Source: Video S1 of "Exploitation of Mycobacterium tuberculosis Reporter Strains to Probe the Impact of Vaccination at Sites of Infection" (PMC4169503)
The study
The authors infect vaccinated and mock-treated mice with fluorescent reporter strains of M. tuberculosis, to examine the stress responses and replication status of individual bacteria in lung tissue. One reporter is a new fusion of single-stranded binding protein (SSB), a replisome component, to GFP; similar fusions are used in other bacteria to follow DNA replication.

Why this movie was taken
It is part of the characterization of the SSB-GFP reporter outside the mouse. Live Mycobacterium smegmatis (strain mc2 155) carrying an SSB-GFP plasmid grow in a microfluidic device in supplemented 7H9 medium. Green is SSB-GFP; red is FM4-64 FX, added to visualize septal membranes. The blue channel is not explained; it may be a transmitted-light image. Single panel, widefield microscopy, one image every 15 min for 12.75 h, played in 10 s. No clock is printed. Scale bar 15 µm.

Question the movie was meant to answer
How is the SSB-GFP signal distributed in individual cells over time, and does it bear any relation to their growth and division?

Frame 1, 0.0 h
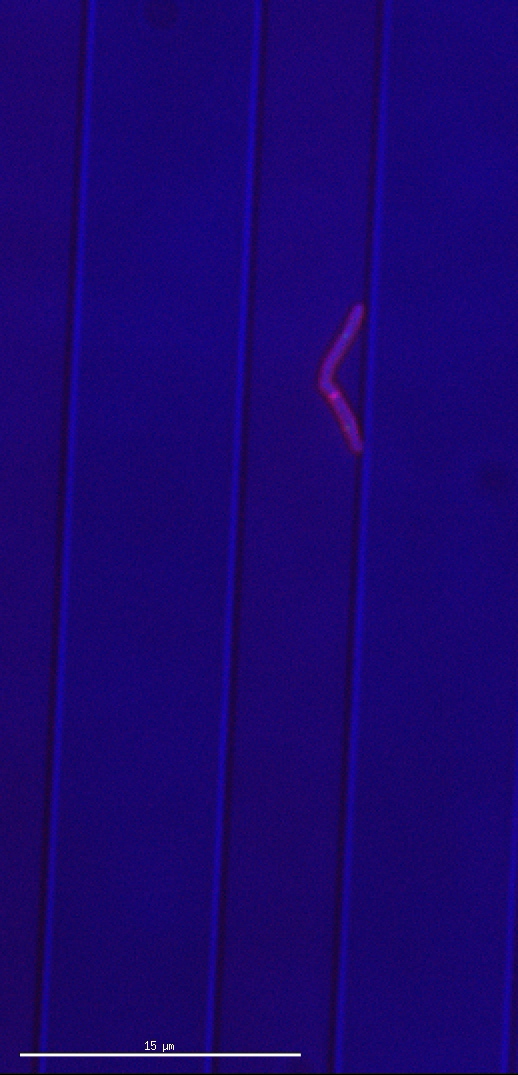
Mycobacterium smegmatis is a rod that lengthens by inserting new envelope at its poles, and it divides by building a septum across the cell. Its circular chromosome is copied by replisomes, where SSB coats the single-stranded DNA exposed at the forks. SSB-GFP should therefore gather into a focus while forks are active and spread through the cytoplasm when they are not, although a focus alone cannot show that synthesis is proceeding. FM4-64 FX marks the membrane and is strongest where a septum doubles it. The experiment asks whether foci appear, split and vanish in step with elongation and septation, as a replication reporter requires.

The movie starts with one rod, or a pair still joined, about 8 to 9 µm long and lying against the channel wall. Division is already under way: a bright FM4-64 spot marks a probable septum, dividing the body unequally into roughly 5 and 3 µm. The sharp bend lies close to that spot but not exactly on it, so it may reflect either the division site yielding or the rod being confined by the wall. Each compartment holds one small SSB-GFP focus, the longer one's slightly the brighter, suggesting that each half has its own chromosome being copied. One frame cannot show whether the halves have separated.

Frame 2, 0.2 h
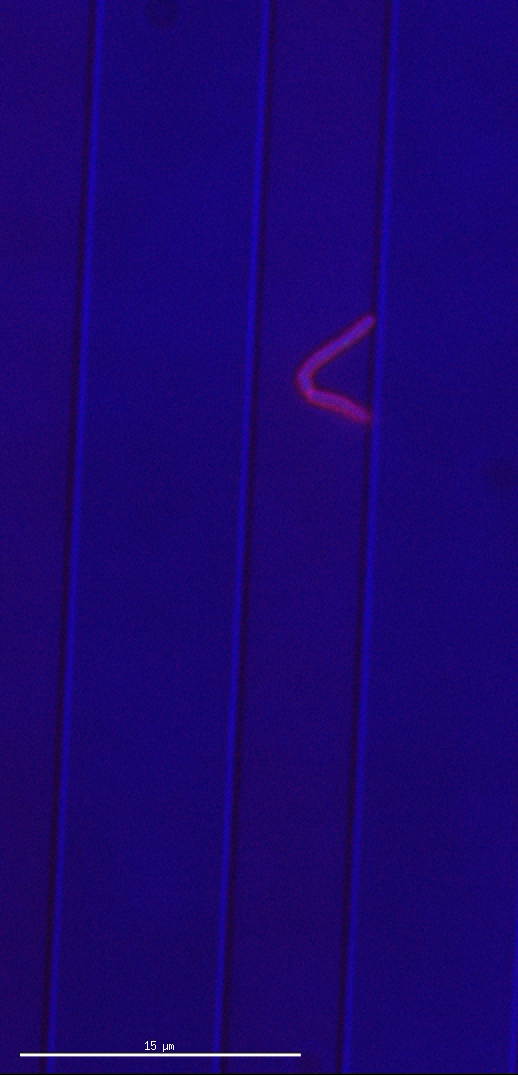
The two compartments are still joined, but they have folded sharply toward each other, closing the angle between them from roughly 125° to about 60-65°. Both tips stay at the channel wall as the bend moves away from it. A corner has now appeared at the FM4-64-marked septum, which was nearly straight before, so the division site probably yields as a hinge. M. smegmatis daughters are known to snap into a V within about 10 milliseconds when the outer wall breaks at the septum, and to stay joined by a hinge (PMC4999543). However, part of the curve still lies in the longer compartment, so confinement or medium flow could also be bending the body, and 15-minute sampling cannot show whether the fold was abrupt.

Any elongation is close to measuring error. The SSB-GFP focus persists in the longer compartment, while the one in the shorter compartment is no longer distinct. The shorter compartment's tip and the septum look softer, so defocus could hide signal; replication need not have ended.

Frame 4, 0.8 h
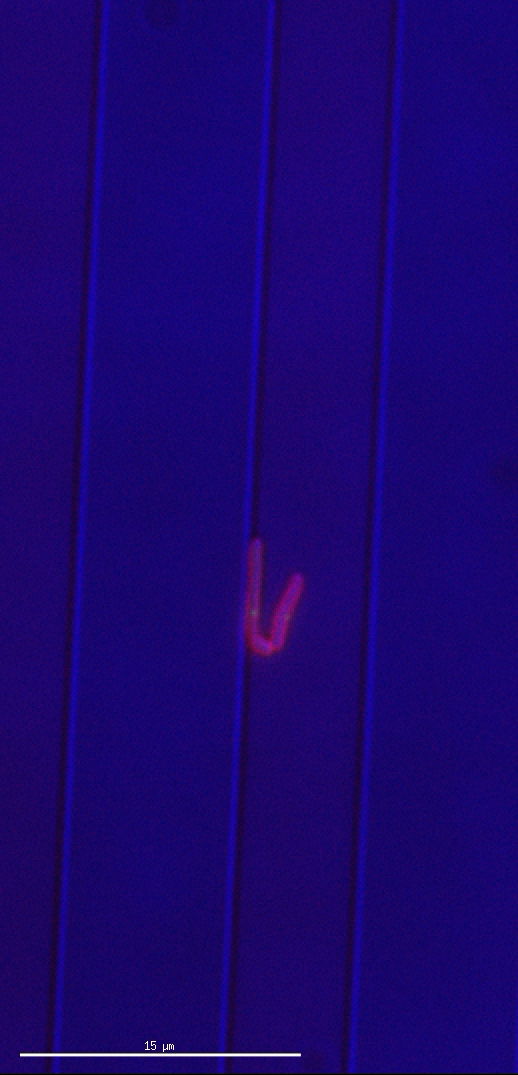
The two compartments are carried together about 13 µm along the channel to its opposite wall, almost certainly by medium flow because *M. smegmatis* has no flagella. They do not come apart, so the division site, still marked by FM4-64, continues to hold them together. Once they stop travelling, the angle between them keeps closing, from roughly 45° to 20-25°. The shorter compartment's tip is now free of any wall, which makes wall confinement less likely and favours a flexible hinge at the septum, although flow could still be pressing it inward.

Each compartment now shows a distinct SSB-GFP focus, and both foci last through two successive images. The earlier loss in the shorter compartment was therefore probably defocus rather than replication ending. One focus per compartment fits a separate chromosome under replication in each, with paired forks perhaps too close to resolve. The longer compartment may have gained about 0.5 µm, which is near measuring error.

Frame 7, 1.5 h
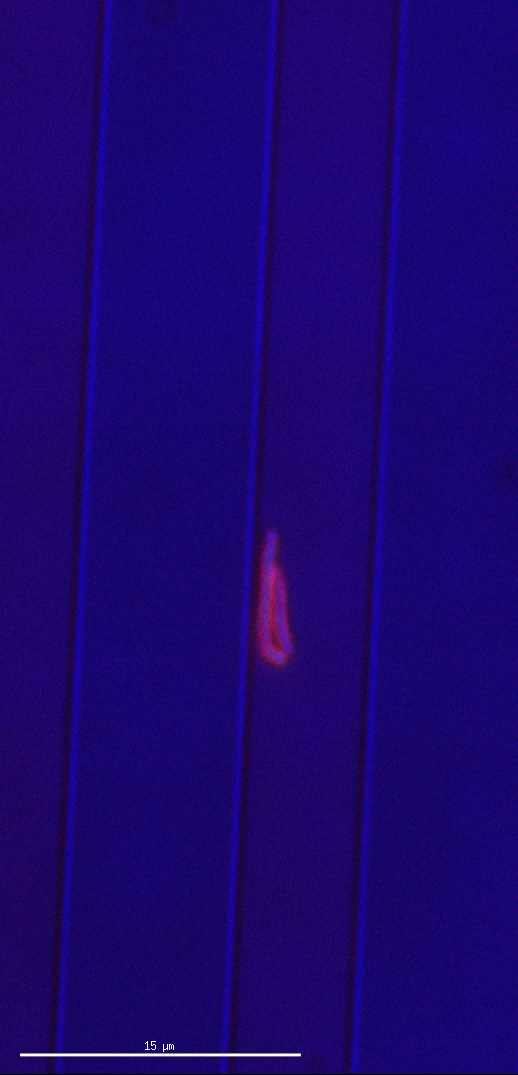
Both compartments are now growing measurably. Each gains close to 1 µm, taking the longer to about 7 µm and the shorter to about 5 µm. A gain of around 20% in 45 minutes suits *M. smegmatis*, which typically doubles in about 3 hours in rich medium. The frames cannot tell which poles are adding envelope.

The angle between the compartments closes stepwise until the shorter one's tip meets the longer one's side by 1.2 h, and they then lie alongside each other. This gradual closure fits a compliant hinge moved by growth or flow better than one sudden snap. The bright FM4-64 line between them is probably two adjacent envelopes, not a new septum.

SSB-GFP foci persist in both compartments at 1.0 h, the shorter one's as two close spots, and a transient third focus sits at the septum. Both compartments keep one focus at 1.2 h. By 1.5 h the longer has lost its focus and the shorter shows only a faint one. Replication may be ending in both while elongation continues, but weak foci could also be out of focus or masked by membrane signal.

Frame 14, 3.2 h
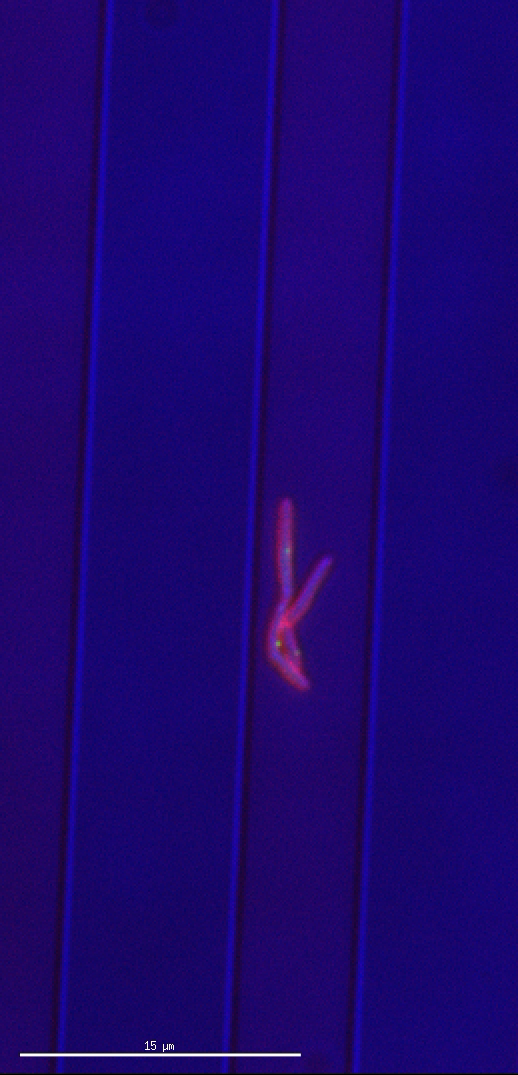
The two compartments, now behaving as cells, each complete another division cycle, giving four compartments still held together. SSB-GFP foci are gone at 1.8 h, then a septum, marked by an FM4-64 band, crosses the longer cell at 2.0 h with a new focus already in each half, the inner one brighter. Both brighten by 2.5 h. The shorter cell lags by about half an hour: its septum is clear by 2.5 h while it has no focus, and faint foci flank it at 3.0 h. This sequence strengthens the idea that the earlier loss of foci marked a finished round of replication, with new rounds starting in each half around septation, although dim foci could still be missed. In other work the replisome signal is dispersed for about half an hour between rounds (PMC6761567), close to the gaps seen here.

Growth continues throughout, to roughly 11 and 7.5 µm, consistent with doubling in about 3 hours. Between 3.0 and 3.2 h the shorter cell bends at its septum by about 50°, throwing its distal half outward. This resembles the snapping known in mycobacteria, when the outer wall tears on one side, far more than the slow first fold did. The thrown half shows no distinct focus.

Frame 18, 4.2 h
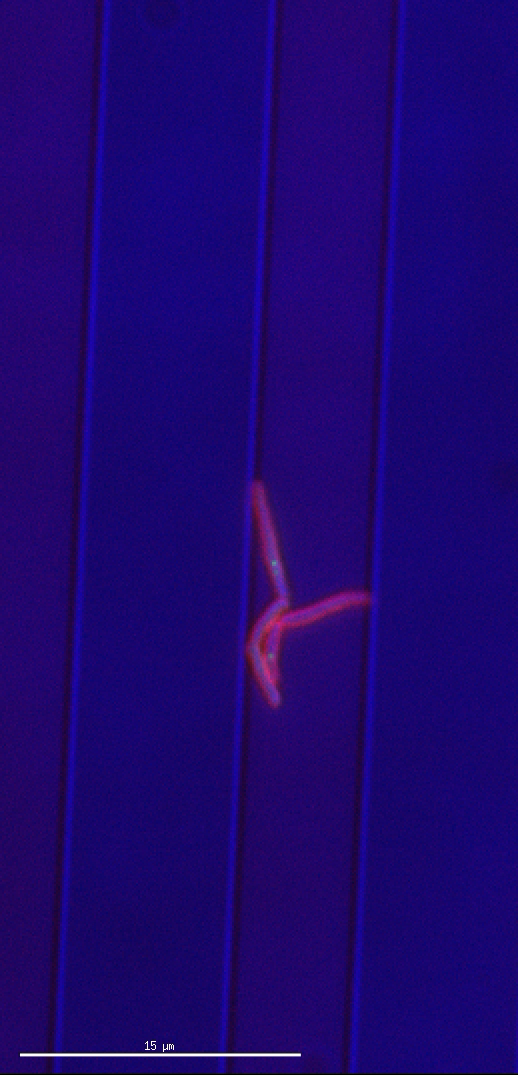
Each half keeps elongating while both newer division sites give way. The longer cell's body goes from about 11 to 13 µm, and its septal corner sharpens from roughly 20° to 50°, mostly between 3.5 and 3.8 h. The shorter cell's thrown half relaxes inward slightly, then swings outward over several images until its tip meets the far wall. That reversible, drawn-out movement weakens my comparison with a single snap, and growth, flow or contact probably helps push a compliant hinge.

In the longer cell's outer half, the SSB-GFP focus stays nearly 3 µm from the septum until 4.0 h while the free tip recedes by about 0.5 µm. This hints at faster extension at the old pole, as known in mycobacteria (PMC5871693). By 4.2 h, however, the focus lies some 0.6 µm nearer the septum, so the replisome itself moves and is an unreliable landmark. The focus brightens, then dims into two close spots by 4.0 h, perhaps separating replisomes. The other half's bright focus is lost after 3.5 h, or shifts to the crossing point, where overlapping cells hide its owner until it vanishes at 4.2 h. The shorter cell's inner half keeps a weaker focus throughout, while its thrown half shows only transient faint spots.

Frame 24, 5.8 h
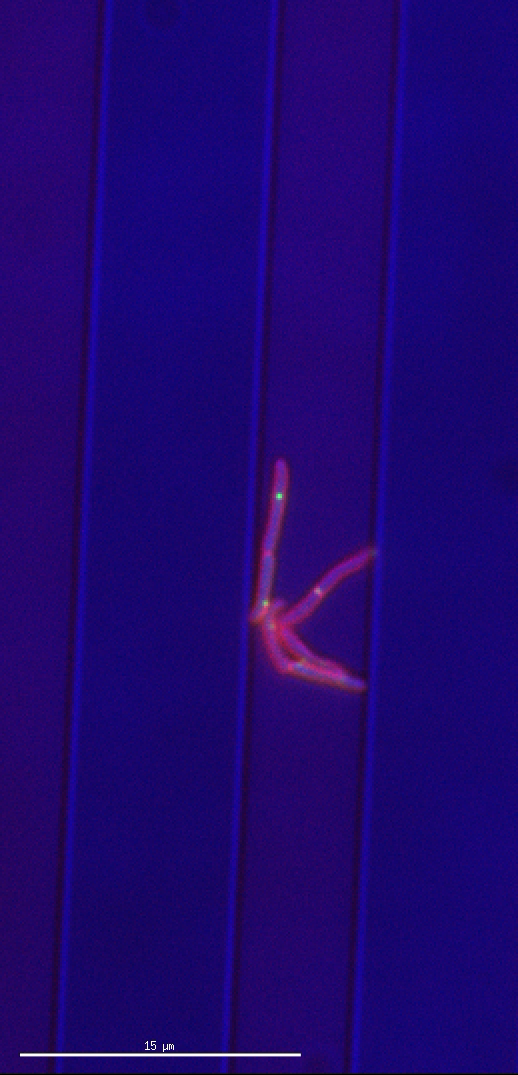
The longer cell's outer half completes another cycle, growing from about 6.6 to 8.5 µm. Its paired SSB-GFP foci have faded to faint spots at and beside the new FM4-64 septum at 4.5 h. A bright focus appears in the distal compartment at 4.8 h and another in the proximal one by 5.0 h, and both persist. This broadly repeats the earlier order: a round probably ends, a septum forms, and a new round starts in each half. The distal focus is far brighter from 5.5 h, but changing focus could contribute as much as more SSB at the forks.

The inner half follows, with a probable septum at its bend by 5.0 h and foci on either side, though overlap obscures ownership. Its end slips past the outer half's from 5.2 h, suggesting that these sisters have finally separated.

The shorter cell's thrown half keeps a mid-cell focus from 4.5 h, briefly doubled at 4.8 h, and a faint spot appears at its tip from 5.2 h. By 5.8 h a clear FM4-64 septum crosses it at the mid-cell focus, which is still bright. This cell divides later than its relatives and without first losing its focus, so the timing belongs to each cell and a focus-free gap is not always visible.

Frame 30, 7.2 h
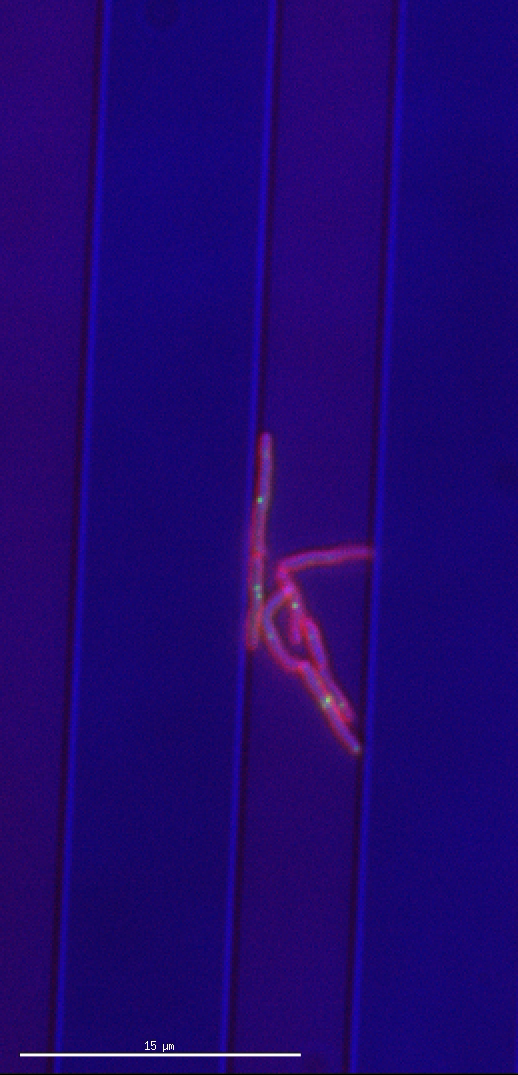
The shorter cell's thrown half folds about 60-70° at its septum between 6.0 and 6.2 h, and the fold persists. It resembles mycobacterial snapping, but growth against the wall pinning its tip could also buckle it. The SSB-GFP focus at the septum lasts until 6.5 h, while weaker spots occupy the outer arm and its tip until 7.0 h. A focus appears in the inner compartment at 6.8 h and brightens by 7.2 h. Its inner end now overlaps a sister's blunt end, suggesting they have separated.

The shorter cell's inner half also divides. Its focus, present until about 5.8 h, is gone at 6.0 h; an FM4-64 septum crosses it by 6.2 h, and foci stand on both sides by 6.8 h, though a touching neighbour complicates the lower one. This repeats the loss, septum and return seen before.

The longer cell's outer half grows from about 9 to 11.5-12 µm. It flexes at its septum by up to 30° but is straight again by 7.0 h, so this junction bends reversibly, probably under flow. The distal focus lies over 3 µm from the septum at 6.0 h, under 2 µm at 6.8 and 7.0 h, and 3 µm again at 7.2 h. The replisome therefore wanders and cannot serve as a fixed mark for pole growth. The proximal focus resolves into two at 7.2 h, perhaps separating replisomes.

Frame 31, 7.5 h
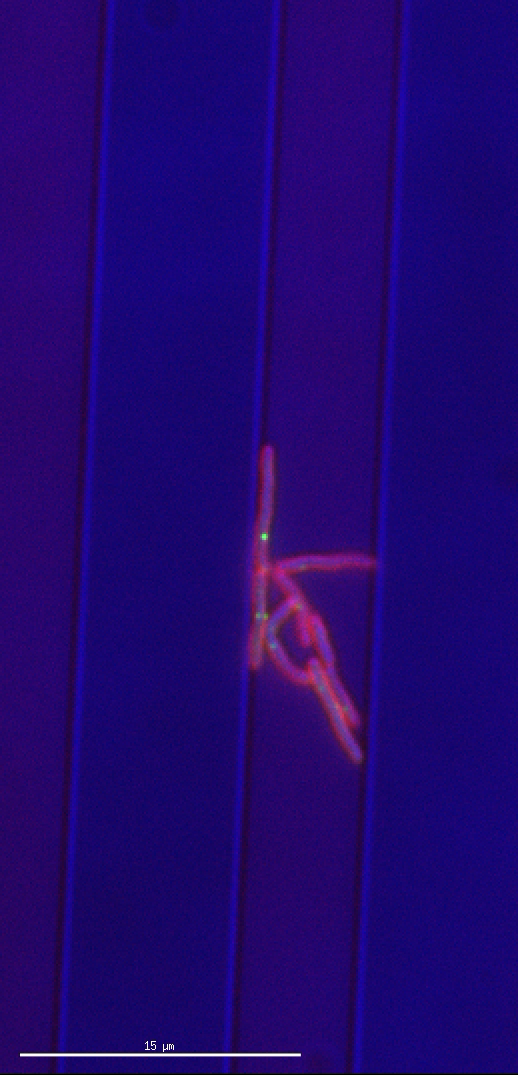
The curved inner-half cell and its lower sister have now probably separated. At 7.2 h their bodies met at a corner, but now the lower cell's blunt end projects almost 1 µm beyond the junction, so one division site apparently no longer holds them end to end. The lower cell's bright SSB-GFP focus has given way to faint spots, which could mean a finished round or defocus, while the curved cell keeps its focus.

In the longer cell's outer half, the distal focus is brighter and about 1 µm nearer the septum, now less than 2 µm away, although that compartment has hardly lengthened, so the replisome has shifted again. The proximal pair turns from lengthwise to crosswise, again suggesting mobility, though a touching neighbour could own one spot.

The thrown half's fold sharpens by perhaps 15°. Its inner focus dims while a faint one appears in the outer arm near the fold, possibly a new round beginning.

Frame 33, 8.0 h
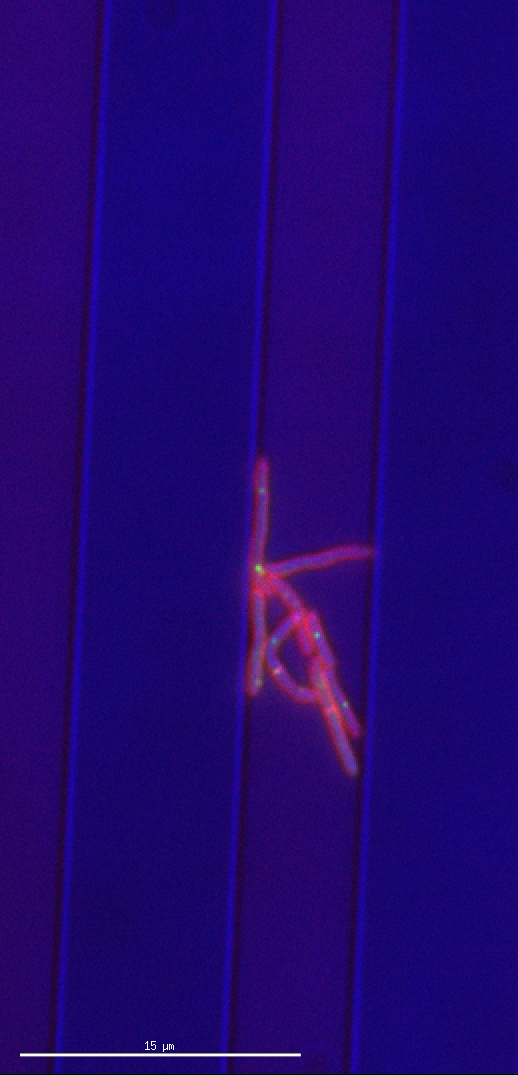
Two of the lower cells now divide. In the curved cell, a probable FM4-64 septum appears at 7.7 h with SSB-GFP foci already on both sides; by 8.0 h a distinct focus remains toward one end and a spot overlaps the septum. As in the thrown half, no focus-free gap is seen. The pause may be shorter than 15 minutes, or a new round may begin before division, as a fraction of M. smegmatis cells are known to do (PMC5871693). Its lower sister shows a bright focus at 7.7 h, so the dimming at 7.5 h was probably not a finished round. That focus then fades as an FM4-64 band crosses the cell at 8.0 h, fitting the earlier order.

The longer cell's outer half reaches about 12 to 12.5 µm. Its distal compartment gains a faint focus near the tip, about 4 µm from a bright one at the junction. These could be separated replisomes, but the thrown half's fold touches that junction and may own the bright spot. The proximal pair gives way to one focus near the opposite pole. The thrown half's outer arm lengthens slightly, with only transient spots.

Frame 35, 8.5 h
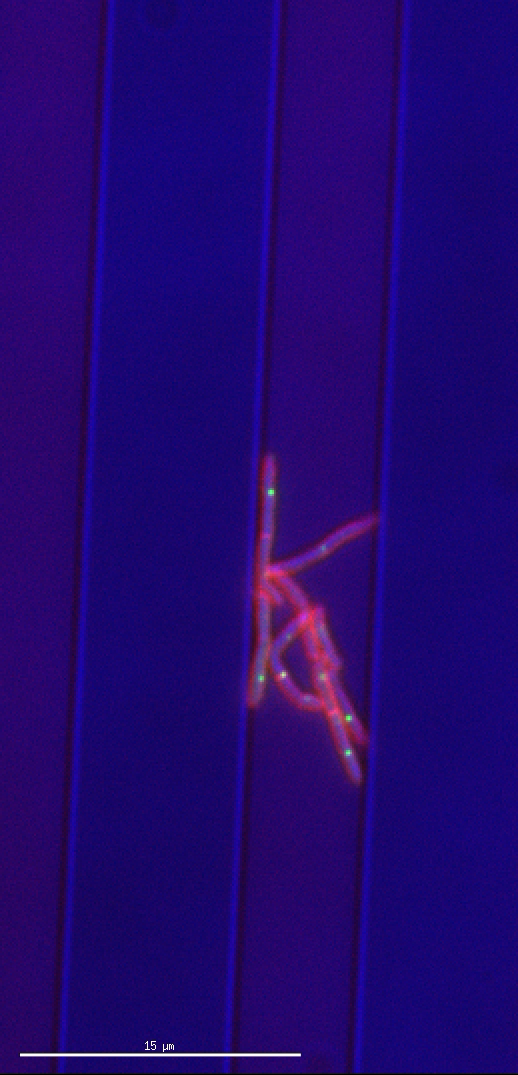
The longer cell's distal compartment now appears to divide again. By 8.2 h its two SSB-GFP foci flank a faint FM4-64 band, which is a distinct probable septum by 8.5 h. The lower focus clears the thrown half's fold at 8.2 h, so the bright spot at 8.0 h was more likely the distal compartment's own. It fades by 8.5 h while the outer one stays bright. As in the curved cell, foci are present before septation, so a focus-free gap is not a fixed step.

The lower sister fits the earlier order instead: after its 8.0 h septum, foci return on both sides by 8.2 h and persist, brighter in the distal half.

A small blunt end now projects beside the old junction, suggesting that the distal and proximal sisters are slipping past each other. The thrown half's outer arm lengthens by about 0.8 µm and its tip slides about 2 µm along the wall, opening the fold and supporting a growth-driven hinge. Its faint new focus needs confirmation.

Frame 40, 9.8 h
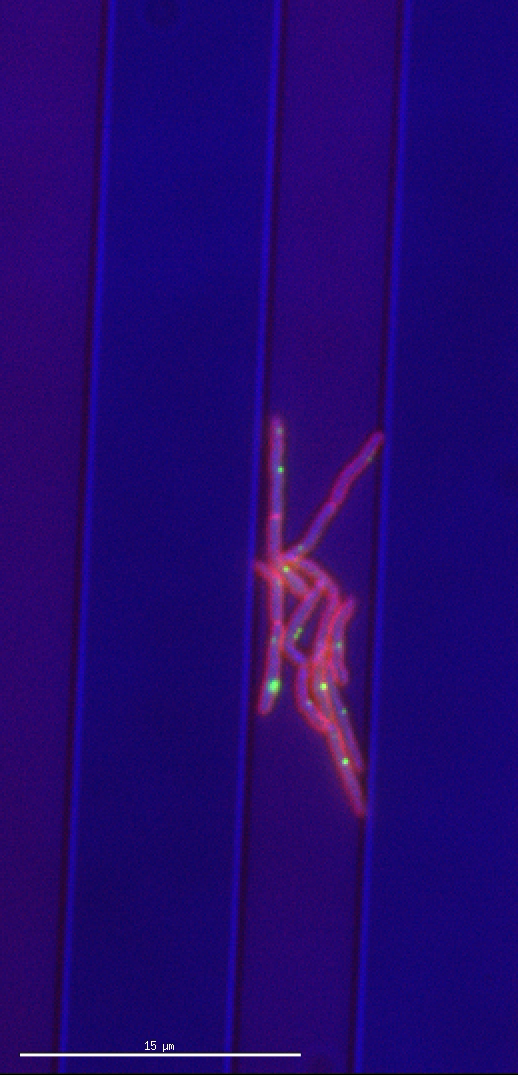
Division reaches two more compartments. In the longer cell's proximal half, an FM4-64 septum appears by about 8.8 h while an SSB-GFP focus is already present, and foci occupy both sides by 9.2 h. The thrown half's outer arm grows from about 6.6 to 8.2 µm. Its mid-arm focus persists where a septum forms at 8.8 h. By 9.0 h a focus lies on each side as well, and the inner one is bright at 9.2 h before all dim, so the earlier focus was probably real. The arm's tip slides about 4 µm along the wall, opening the fold further.

The longer cell's distal half is brightest at 8.8 h, then its single focus becomes two and briefly three. More than two could mean overlapping rounds, which other work finds in roughly a tenth of cells (PMC6761567), but one frame is weak evidence.

In the proximal half's lower compartment, the main focus brightens at every image after 8.8 h and at 9.8 h is unusually large. Neighbouring foci do not brighten to match, so defocus alone is unlikely; clustered replisomes or SSB gathering at stalled or damaged forks are possible. The two halves' blunt ends now cross, supporting separation.

